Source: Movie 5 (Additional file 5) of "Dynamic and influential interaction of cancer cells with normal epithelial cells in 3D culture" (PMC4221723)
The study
The authors mix human breast cancer cells (MDA-MB-231) with non-cancerous dog kidney epithelial cells (MDCK) in a basement membrane gel (Geltrex), grow them for 7-12 days, and film them live on a spinning disc confocal microscope. In this gel MDCK cells form spheres whose basal side faces outward, so the cancer cells can reach it.

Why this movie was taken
It is one of several films of the two cell types in co-culture. MDA-MB-231 cells carry GFP (green); MDCK cells carry membrane-targeted mCherry-CAAX (red). The paper calls the red mass an MDCK sphere and the roughly horizontal line of green cells a stream of MDA-MB-231 cells. Single panel. Images were taken every 20 min at 21 Z-planes 4 µm apart (80 µm in total) for a stated 21 h, then deconvolved. Most co-cultures used five cancer cells per MDCK cell; the ratio here is not stated. No clock or scale bar is visible in the frames checked.

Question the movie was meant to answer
How do the cancer cells and the epithelial cells move and behave relative to each other over time in 3D?

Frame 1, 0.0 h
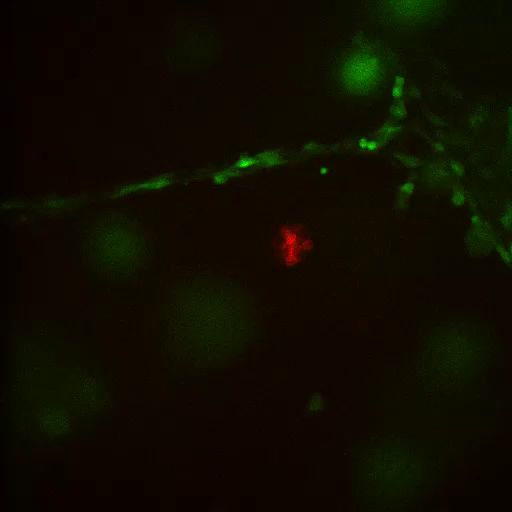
This culture sets two epithelial-derived cell types with opposite habits in one basement membrane gel. MDCK cells keep E-cadherin junctions and normally build a polarised sphere, with the basal side facing outward onto the laminin-rich matrix. MDA-MB-231 cells are mesenchymal-like and lack E-cadherin; in other 3D work they elongate, pull on matrix through integrins and actomyosin, and follow paths opened or aligned by earlier cells. The film asks whether such cells approach, ignore or disturb an epithelial sphere whose basal face is exposed to them.

At the start, the GFP-labelled cancer cells are already organised into a multicellular stream: spindle-shaped cells lie end to end along one shared line, which joins a looser branching network of elongated and rounded cells. That alignment suggests a common track, probably remodelled matrix, although one frame cannot show movement or its direction. The paired bright round cells on the stream could be a recent division, or simply rounded or dying neighbours. Broad hazy GFP patches are probably cancer cell clusters outside the focal plane.

The MDCK sphere is small and lobed, with mCherry-CAAX brightest along internal membranes, where cells presumably abut; no open lumen is evident. It sits apart from the stream, with no visible contact yet.

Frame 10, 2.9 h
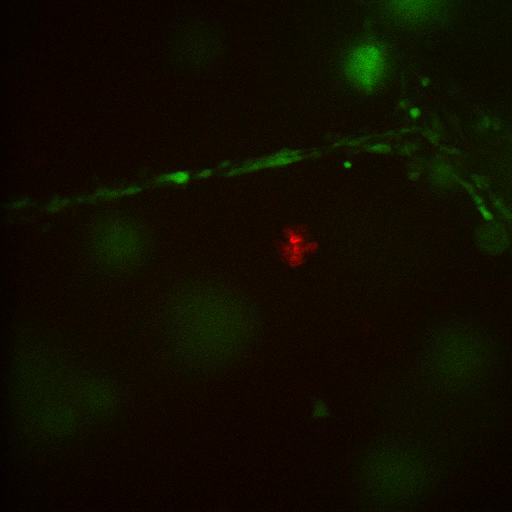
The cancer cells are using the stream as a track: within three hours they reshuffle along a line that itself persists and straightens near the branching network. The brightest spindle cell, as far as it can be followed, travels along the line away from the network, and its neighbours elongate, overlap and shift with it. This supports the shared-track idea, probably a channel or aligned matrix maintained by cell traction, although cell-to-cell guidance would look similar. In the network, cells change shape and position more irregularly.

The paired round cells have separated and rejoined the stream within the first hour, which argues against death. They may be daughters respreading after division, or cells leaving a reversible rounded state; the study's monoculture films of these cells are described as showing repeated switches between round and spindle shapes. Beside the stream, a rounded cell closes on the bright out-of-focus cluster, which then bears a small bulge; it probably joined, though depth is uncertain.

The MDCK sphere keeps its lobed outline and place, showing no contact with or attraction of passing cells, as expected of cohesive, junction-bound cells.

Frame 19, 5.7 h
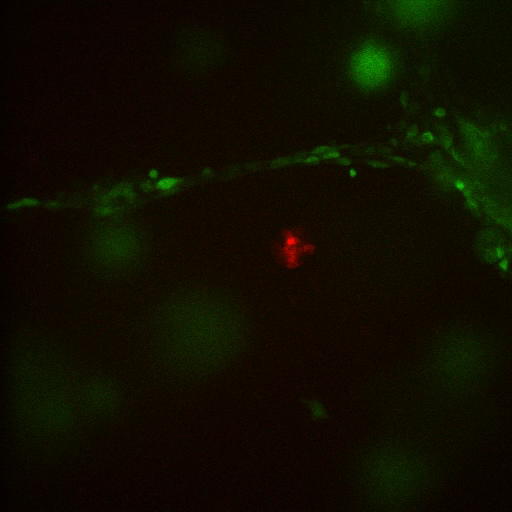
The stream is behaving as a deformable, shared path: cancer cells keep moving along it while its network end bends toward the MDCK side. Since the sphere and out-of-focus clusters scarcely shift, this is local, probably uneven traction from the crowding network, where elongated cells now form a broad GFP-positive mass. The earlier straightening was temporary.

Traffic along the path is not one-way. The brightest spindle cell continues away from the network until about 4.1 h, pauses, and then a bright cell moves back toward the network step by step from 5.1 to 5.7 h, so it probably reversed, although replacement by a neighbour is possible. Cells bunch there into a thicker, loop-like stretch.

Paired round cells appear on the stream near the network at 3.5 h, and others by 4.8–5.1 h. Most later give way to spindle cells. Division and respreading would produce this, but so would the reversible rounding these cells are reported to show in monoculture, and no nuclear marker separates the two. A small round cell beside the stream never spreads, so it may be dying.

The MDCK sphere stays cohesive and untouched; the stream passes it by.

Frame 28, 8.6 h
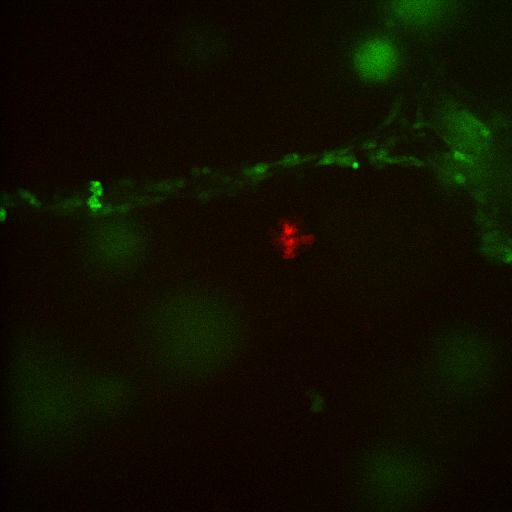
The stream keeps remodelling while a cell within it probably divides. The brightest GFP-labelled cell is round by 6.0 h, loosens briefly at 6.4 h, and is round again from 6.7 to about 8.0 h, as cells do when they release adhesions and stiffen their cortex for mitosis. A small body beside it from 7.0 h is either a bleb or a neighbour. The cell stretches across the stream by 8.3 h and forms two lumpy bodies by 8.6 h, while shifting away from the network. Blebbing during cytokinesis would give such surfaces, but death by fragmentation or a reversible rounded phase remains possible; respreading as two cells would favour division.

Elsewhere the stream widens into partly separate rows of cancer cells, so the path holds several cells abreast. Near the network, its bend gives way to a straighter, forked junction with elongated cells, suggesting redistributed traction. The small unspread cell now abuts the stream, though it still shows no spreading.

The MDCK sphere remains cohesive and uncontacted, but from about 7 h it begins to creep toward the stream, by roughly a fifth of its width. A distant cancer cell moves a similar way while the out-of-focus clusters stay put, so whole-field drift does not explain it. Local pull through the gel is possible; attraction cannot be told apart from it.

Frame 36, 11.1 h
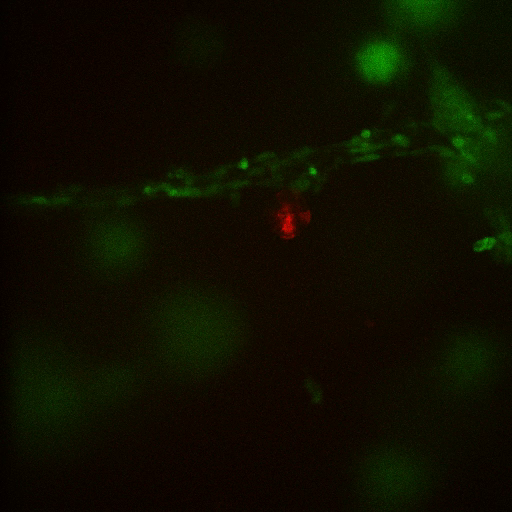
The cancer cells and the MDCK sphere are now closing on each other, ending the earlier separation. From about 9.5 h, stream cells bunch and bulge toward the sphere, carrying the small unspread cell with them. The sphere moves toward the stream mainly between 10.2 and 10.8 h, and by 11.1 h its faint mCherry-CAAX margin lies against the bulge. Contact is likely, but an overlap in depth is possible.

The sphere moves about twice as far as the distant cancer cell, while the out-of-focus clusters barely shift, so whole-field drift is insufficient. Probably stream cells pull it through the shared matrix; direct adhesion or the sphere's own motility could also contribute. It stays compact, with no visible cell loss or entry.

The two bodies from 8.6 h flatten and elongate along the stream by 10.2 h, favouring division over death. Near the network, the fork's side branch folds into straighter parallel strands, again consistent with traction.

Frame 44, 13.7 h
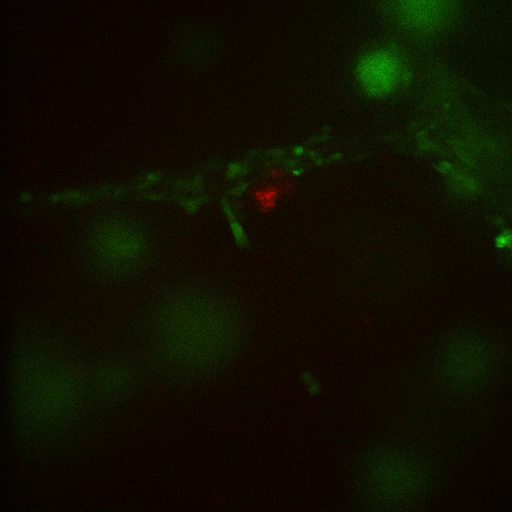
The cancer cell stream and the MDCK sphere are now joined in place: the sphere keeps moving in against the stream until about 13 h and is also carried along it, away from the network, mainly after 12 h. Its dimmer mCherry-CAAX lobe overlaps the row of cancer cells, and a spindle cell lies along that margin from about 11.8 to 13 h, making contact more convincing, though depth could still mislead. The bright cluster across the stream and the distant cancer cell also shift toward the stream while other clusters stay put. This convergence favours traction through the gel over whole-field drift or simple sphere migration, although the distant cell, which lengthens into a two-lobed body, may be crawling by itself.

Beside the sphere, a cancer cell branches off, faintly visible by 12.1 h, and lengthens into the gel by 13.7 h, probably opening or following a new path. The small unspread cell keeps to the sphere's edge, suggesting passive carriage.

The sphere's mCherry-CAAX signal falls and its outline softens from about 11 h, while cancer cells far along the stream fade too. The focal plane is therefore probably slipping off both, so the sphere's apparent compaction and the thinning of the stream's network end cannot be read as real changes. No clear invasion is seen.

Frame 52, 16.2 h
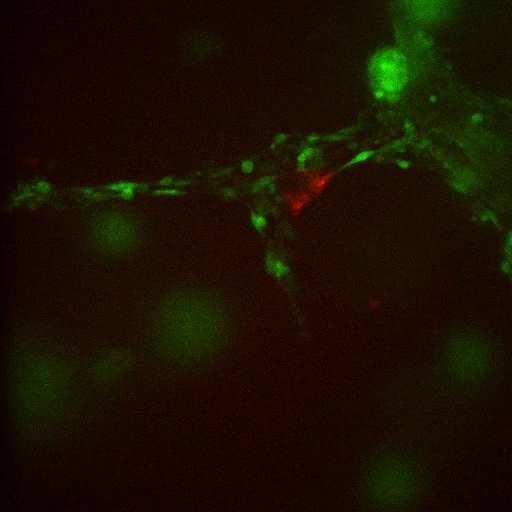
The cancer cells turn the single-cell side branch into a multicellular one beside the MDCK sphere. Its elongated leader shortens by 14.6 h, two rounded cells lie there by 15.0 h and a small cluster by 15.3 h, probably through recruitment from the stream, division or both. At 15.9 h the group sends out a pointed front. Farther out in the gel, the distant cancer cell, now two bodies, has crept toward the branch and from 15.0 h extends a long thin process along almost the same line as that front. The two may be following a shared strand of strained matrix, or sensing each other.

Another cancer cell appears to leave the bright cluster. It is a round body in the gap at 15.3 h, then elongates against the stream by 15.9 h with a process trailing back.

From about 14 h the sphere shifts toward the network, reversing its earlier course, which fits changing traction.

At 16.2 h the focal plane and the mCherry background change abruptly. The branch suddenly reaches much farther and the distant pair is gone from view, so the pair may have joined the branch during a filming break, or one has come into focus as the other left it. The sphere's new angular shape beside a taut spindle cell, and the strands now visible to the network, carry the same doubt.

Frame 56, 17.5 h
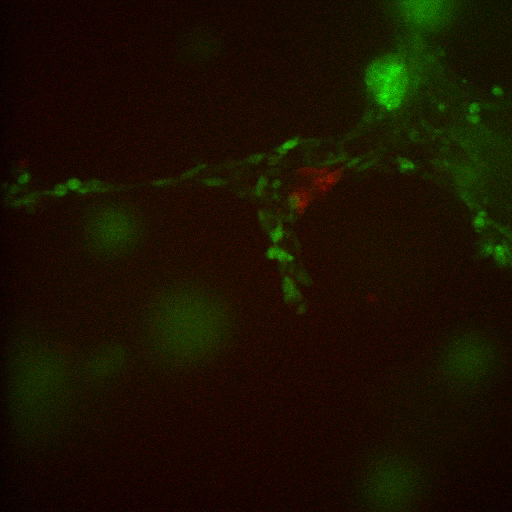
The MDCK sphere now sits at a three-way junction of cancer cell paths, and its angular shape persists through 17.5 h. Its free edge continues the smooth concave arc running from the network strand to the side branch, as expected if cells at both ends pull on shared matrix. Because this whole interval is seen at the focal depth adopted at 16.2 h, the angular outline could also be a different level of the sphere; persistence alone does not prove that it was deformed. The taut spindle cell shortens by 16.9 h, yet elongated cells still occupy that corner.

A rounded cancer cell appears at the sphere's free edge at 16.9 h and shifts along it toward the branch by 17.5 h, dimming. It probably crawls over the exposed basal surface; entry cannot be judged without depth, and the mCherry-CAAX mass remains cohesive.

The side branch stops advancing: its thin front withdraws slightly while cells fill the shaft behind a blunter tip, so recruitment outpaces extension. Meanwhile the stream beyond the sphere thins toward single file, probably as its cells redistribute toward either end.

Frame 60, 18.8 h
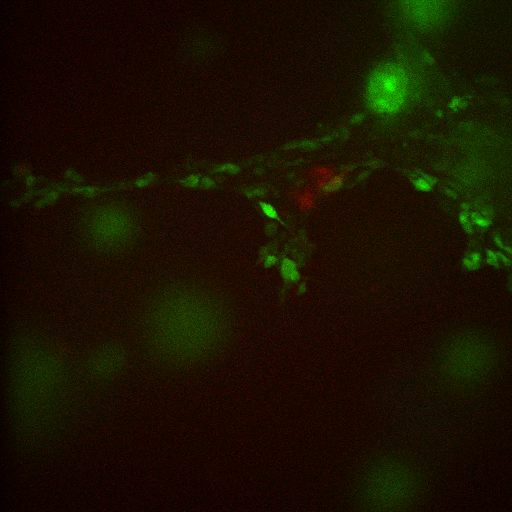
The cancer cells are using the concave edge of the MDCK sphere as part of their road. A GFP-labelled cell from the network strand reaches the sphere's corner by 18.5 h and overlaps its free edge by 18.8 h, while a spindle cell farther back follows more slowly along the same arc. The mCherry-CAAX mass now looks two-lobed beside the arriving cell; it may be indented, but rotation or overlap in depth could look the same, and no MDCK cell clearly detaches.

The earlier rounded cell is no longer seen at that edge from 17.8 h. A bright cell appears at the branch base then, possibly the same one, which favours crawling past over entry. That bright cell elongates by 18.5 h and heads toward the stream, trailing a process. The branch tip meanwhile draws back and its cells bunch up, so protrusion is losing to traction or traffic is reversing. Cells refill the stream beyond the sphere, making its thinning temporary.

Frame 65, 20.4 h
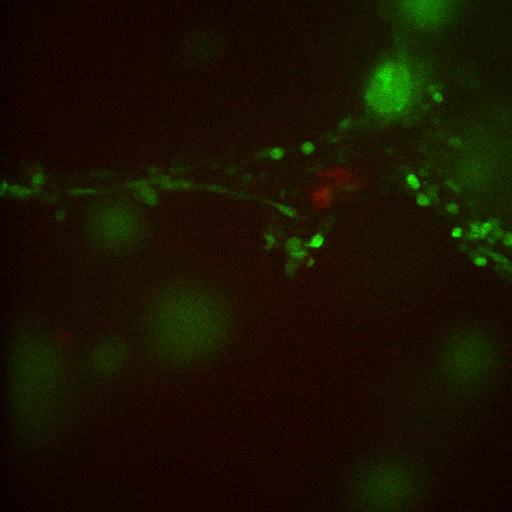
The cancer cell road along the MDCK sphere carries one more cell across, then its network side loosens. The GFP-labelled cell on the sphere's free edge elongates by 19.1 h, passes over the lobe nearest the branch at 19.4 h, and probably reaches the branch by 19.7 h. This supports crawling past over entry. The sphere stays cohesive, and its two-lobed outline remains after the cell has gone, so overlap with that cell does not explain it; a lasting indentation or the sphere's own lobed form at this focal level could.

Behind it, the strand toward the network empties. Its elongated cells become separate round bodies from 19.1 h, and the spindle-shaped row leading to the bright cluster becomes two round cells by 20.4 h. Some may be dividing, or the cells may be releasing the matrix briefly, since rounding is reported to be reversible in this line. Cells farther along the stream remain elongated, which argues against general stress.

The sphere does not recoil from the gap; it moves toward the network by about a quarter of its length, so matrix tension or other strands probably still hold it. The branch keeps shortening, while a thin spindle cell lies between its base and the stream.

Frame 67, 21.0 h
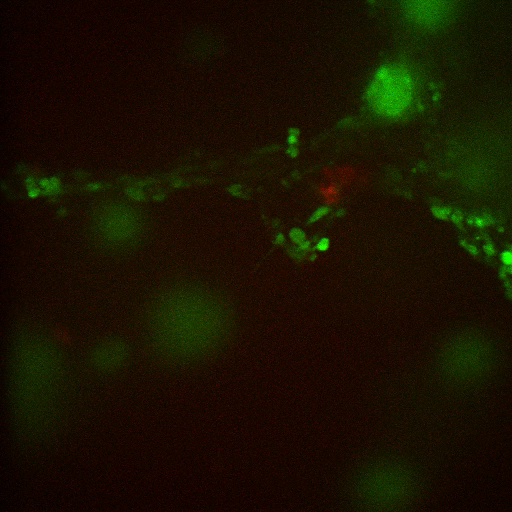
The cancer cells keep exchanging places around a cohesive MDCK sphere, while the gap on its network side widens. The two bright round cells nearest the sphere have probably elongated by 20.7 h and moved back along the strand, which then ends in a compact row. Their respreading fits brief release of the matrix, or division, better than a lasting loss of adhesion.

Across the sphere, the spindle cell at the stream's end probably rounds by 20.7 h, then elongates by 21.0 h between the branch and the sphere, pointing at its lower lobe. The stream behind it breaks into shorter cells. The two round cells in the upper row meet, then form a lobed column that could be division, fragmentation or simple stacking. The branch sends a thin process into the gel, perhaps a new probe.

Over the film, MDCK cells stay together and are displaced, with no clear invasion, while cancer cells treat the sphere as a surface to crawl past.

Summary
The MDA-MB-231 cells build and maintain a shared multicellular path, while the MDCK cells hold together as a cohesive group that is displaced with it. At 0.0 h spindle-shaped cancer cells already lie end to end, apart from the sphere. Until about 9 h they move along the line in both directions, and one bright cell probably rounds, divides and respreads (6.0–10.2 h). The sphere creeps toward the stream from about 7 h, faster from 10.2 h, meets its bulge at about 11–12 h and keeps moving in until about 13 h. It is then carried away from the network until about 14 h and back toward it afterwards. Traction through shared matrix probably drives this, but forces and matrix were not imaged. Beside the sphere, a single-cell branch (from 12.1 h) becomes multicellular by 15.3 h, looks far longer at 16.2 h, and shortens from about 17 h. Cancer cells cross the sphere's edge at 16.9–19.7 h. By 21.0 h the network-side strand has opened a gap. Focus slips from about 11 h and resets, with a brighter mCherry background, at 16.2 h, so shape, brightness and length cannot be compared across that step.

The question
The movie answers this partly. The cancer cells are mobile and exchange neighbours along persistent paths, whereas the MDCK cells stay together and move as a unit. The two begin apart (0.0 and 8.6 h), are together at 13.7 h, and share the path at 18.8 h, where a GFP-labelled cell overlaps the sphere's edge; by 21.0 h the sphere lies nearer the network. I saw no clear entry of cancer cells or loss of MDCK cells; small mCherry-positive bodies elsewhere in the gel could not be traced to this sphere. Flattened depth leaves true contact, deformation and invasion uncertain. One sphere, without a cancer-free control, cannot show whether the cancer cells cause its movement or whether either type attracts the other.

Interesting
First, the sphere reverses direction at about 14 h while several out-of-focus clusters barely shift, so the cancer cells may tow it through the gel. Another film of this study shows an extension of cancer cells reaching MDCK cells and retracting together with them, which fits. I am moderately confident. Beads in the gel, inert sphere-sized particles, myosin inhibition or laser cutting of a strand would separate towing from MDCK motility.

Second, by 15.9 h the branch front and the process of a distant cancer cell pair point at each other along nearly one line. Strained matrix between them, rather than the MDCK surface, might steer the branch. The pair is lost from view at the 16.2 h reset, so whether they joined is unknown and confidence is low. Matrix imaging, and branch positions with spheres, inert particles or isolated cancer cells nearby, would test it.

Third, paired bodies lie across the stream at 8.6 h. In collagen, MDA-MB-231 cells that stay elongated in mitosis divide along their long axis [PMC4872764]; a cell that rounds first might escape that rule and place daughters side by side, widening the stream. The two bodies later lie along the stream, and reversible rounding could mimic division elsewhere, so confidence is low. A histone marker, a death reporter and 3D spindle angles would decide.

